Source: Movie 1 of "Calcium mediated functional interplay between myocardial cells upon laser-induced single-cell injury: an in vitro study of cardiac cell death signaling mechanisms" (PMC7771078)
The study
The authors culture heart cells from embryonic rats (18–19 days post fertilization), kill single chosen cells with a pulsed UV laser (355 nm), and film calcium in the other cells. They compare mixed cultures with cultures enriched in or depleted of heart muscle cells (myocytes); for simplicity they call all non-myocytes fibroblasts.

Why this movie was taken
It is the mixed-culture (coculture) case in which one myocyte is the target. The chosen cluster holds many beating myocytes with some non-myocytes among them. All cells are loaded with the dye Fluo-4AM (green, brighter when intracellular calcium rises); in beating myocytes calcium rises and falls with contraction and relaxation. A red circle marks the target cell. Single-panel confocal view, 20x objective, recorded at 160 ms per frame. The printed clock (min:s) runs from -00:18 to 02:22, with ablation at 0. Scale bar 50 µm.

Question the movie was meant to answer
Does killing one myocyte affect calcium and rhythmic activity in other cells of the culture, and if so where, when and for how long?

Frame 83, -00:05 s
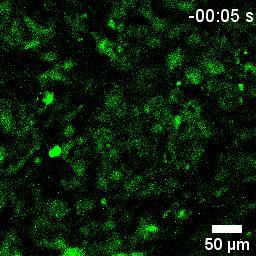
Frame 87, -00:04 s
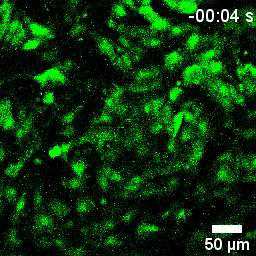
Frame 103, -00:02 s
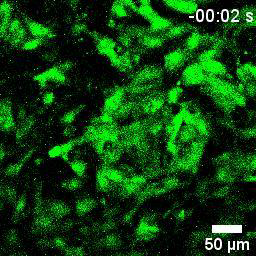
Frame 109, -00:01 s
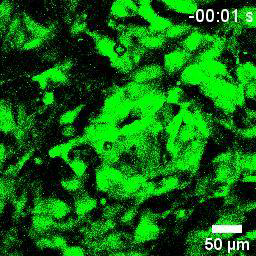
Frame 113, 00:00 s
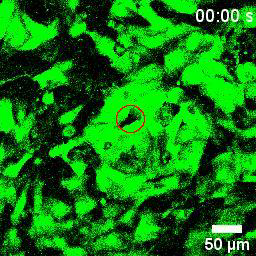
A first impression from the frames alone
Global calcium loading seems to begin as a beat that fails to relax, about two seconds after the target is already impaired. In the frames and notes, the target is already weak in the beat near -4 s, yet that beat relaxes normally in all other cells. Loading appears only after the next beat (about -2 s). From then on calcium in the cluster and the upper-right cells keeps climbing instead of falling, while left cells relax and fire again. Loading is near-simultaneous over more than 100 µm with no resolved outward front, which diffusion of calcium from the wound does not explain easily. Inference: injury current through gap junctions may hold a well-coupled region depolarized, so a normal beat becomes a sustained plateau (calcium entry, reverse sodium-calcium exchange). A fast released mediator or later laser pulses are alternatives.

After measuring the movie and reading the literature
Calcium loading probably starts before the blamed heartbeat
In one film of one laser-killed heart cell, calcium near the wound seems to start rising before the next beat arrives, and a brightness change across the whole picture exaggerates how completely that beat fails to relax; in a second film, two connected neighbours jump together to a held calcium level about one second after their last beat.

No voltage record, blocker, laser log or repeat exists for this claim, so every cause below is untested.

The first reader proposed that calcium loading begins when an ordinary beat fails to relax. The raw contrast is there. After the beat at frames 99-101, 0 of 69 tiles in the cluster and 0 of 33 in the upper right fall by 30%, while 45 of 60 on the left do.

But the whole picture changes brightness at the same time. Twenty-four small, non-beating objects drop to 0.43 of baseline by frames 97-99 and then settle near 2.1 times baseline for the rest of the movie. Corrected with them, almost all tiles relax. That correction would make even a flat trace fall, and a few objects do not follow it, so I do not treat it as proof. What survives any shared factor is the regional difference: the cluster and upper right stop at 3.4 and 3.2 times rest, the left at 1.5. Failure to relax is real, its size uncertain, and the climb to zero is strongly inflated.

Loading probably starts earlier. Streaks at the target, which I read as the laser, grow over frames 89-97. Within 40 um, raised tiles number 2 of 13 at frame 91, 8 of 13 at 93 and 13 of 13 at 95; the beat appears at 99. Against this, frame 91 is no better than a control frame, only 8 of 13 pass a stricter limit set by distant tiles, grading with distance inside the cluster is weak, and a focus change could contribute. Farther than 40 um I see no ordered front, as the reader said.

Movie 4 is cleaner but is also one event. A spot appears at the laser site 4-5 frames after a beat, with earlier visible beats 29-32 frames apart, and a front crosses the nearby cells. So loading there does not start on an ordinary beat, unless the rhythm was irregular; only two earlier beats are clear. In 2 of 2 coupled cells measured beyond the target pair, calcium steps together to about 1.5 times rest and holds. The front then reaches cell 3; cell 4 only holds. The one separate cell shows no step and rises late. Injury depolarization could explain the step, diffusion the front, and a released substance the late rise.

The source paper reports the spread, loss of beating and recovery, and argues for gap-junction diffusion; its text and Figs 1 and 3-7 do not address beat order or the early step. The nearest opened paper outside it is on astrocytes. Verdict: an ordinary beat as the starting event is unlikely; a fast electrical contribution is open.

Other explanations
1. Reader's version: an ordinary beat becomes a plateau and starts the loading. For: raw fall in 0/69 cluster and 0/33 upper-right tiles; upper right little raised before the beat (UR 0.89, 1.36, 1.08; UR2 1.05, 1.03, 1.07 at 93-97) yet held near 3 times rest after it. Against: 13/13 near tiles raised at 95; Movie 4 onset between beats. As the start 0.2; as a contribution in outer cells 0.35.
2. Focus or brightness shift mimics the pre-beat rise. For: static objects already at 0.71 at frame 93; unequal change among objects; far tiles reach 27/125 at 95; weak grading. Against: at 93 the same cluster differs by side (clE 1.06, clW 1.51, clN 1.59), near tiles have the highest median. 0.3.
3. Pure calcium diffusion through gap junctions (authors). For: Movie 4 front. Against: steps in cells 3 and 4 at once before the front reaches cell 3; flat outer rings in Movie 1. As sole cause 0.2.
4. Released mediator such as ATP. For: separate cell 5 in Movie 4 rises to 4-5 times rest about 1.5 s after the spot; known in astrocytes. Against: does not easily give the step in cells 3 and 4 but not 5. As a contributor 0.5.
5. Irregular extra beat in Movie 4. For: few beats to set the rhythm. Against: step (1.5) exceeds earlier peaks (1.05-1.25) and does not relax. 0.25.

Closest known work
Nearest opened: PMC7771078 (source): same events; reports spread, loss of beating, recovery by distance. Left as new: order relative to the beat and the early step in 2 cells of Movie 4. PMC9364045 (opened): lysis of one astrocyte disrupts neighbours' spontaneous calcium; apyrase blocks all but adjacent cells; no beats. PMC6403391 (passages opened): cutting one Z-disc in cardiomyocytes; cells survive, no comparable loading. PMC13738708 (only abstract-length text): endothelial injury, first ring blocked by carbenoxolone, farther spread by ATP; same two-part idea. PMC3629559 (search abstract only): gap-junction wound wave in fly epidermis. PMC7758443 (search abstract only): model of coupled myocytes with mechanically triggered waves. Six searches found no paper testing whether injury loading starts on a beat; that is a limited search.

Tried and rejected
Raw intensity alone (static objects change 0.43-2.1 times). Printed zero as laser time (streaks precede it). Frame 91 as proven onset (2/13 tiles, equal to control frame 81). Thresholded connected area as front speed (areas merge). Corrected fall of 68/69 tiles as independent proof of relaxation (a rising divisor produces it). Lateral drift (0.1 px). Brightness dip as a general feature (not seen in Movie 2; Movie 3 only slow). Movie 5 beat timing (too coarse). The in-sample null of 0.000 for z>3 is not independent, so frames 63, 79 and 81 were used as controls.

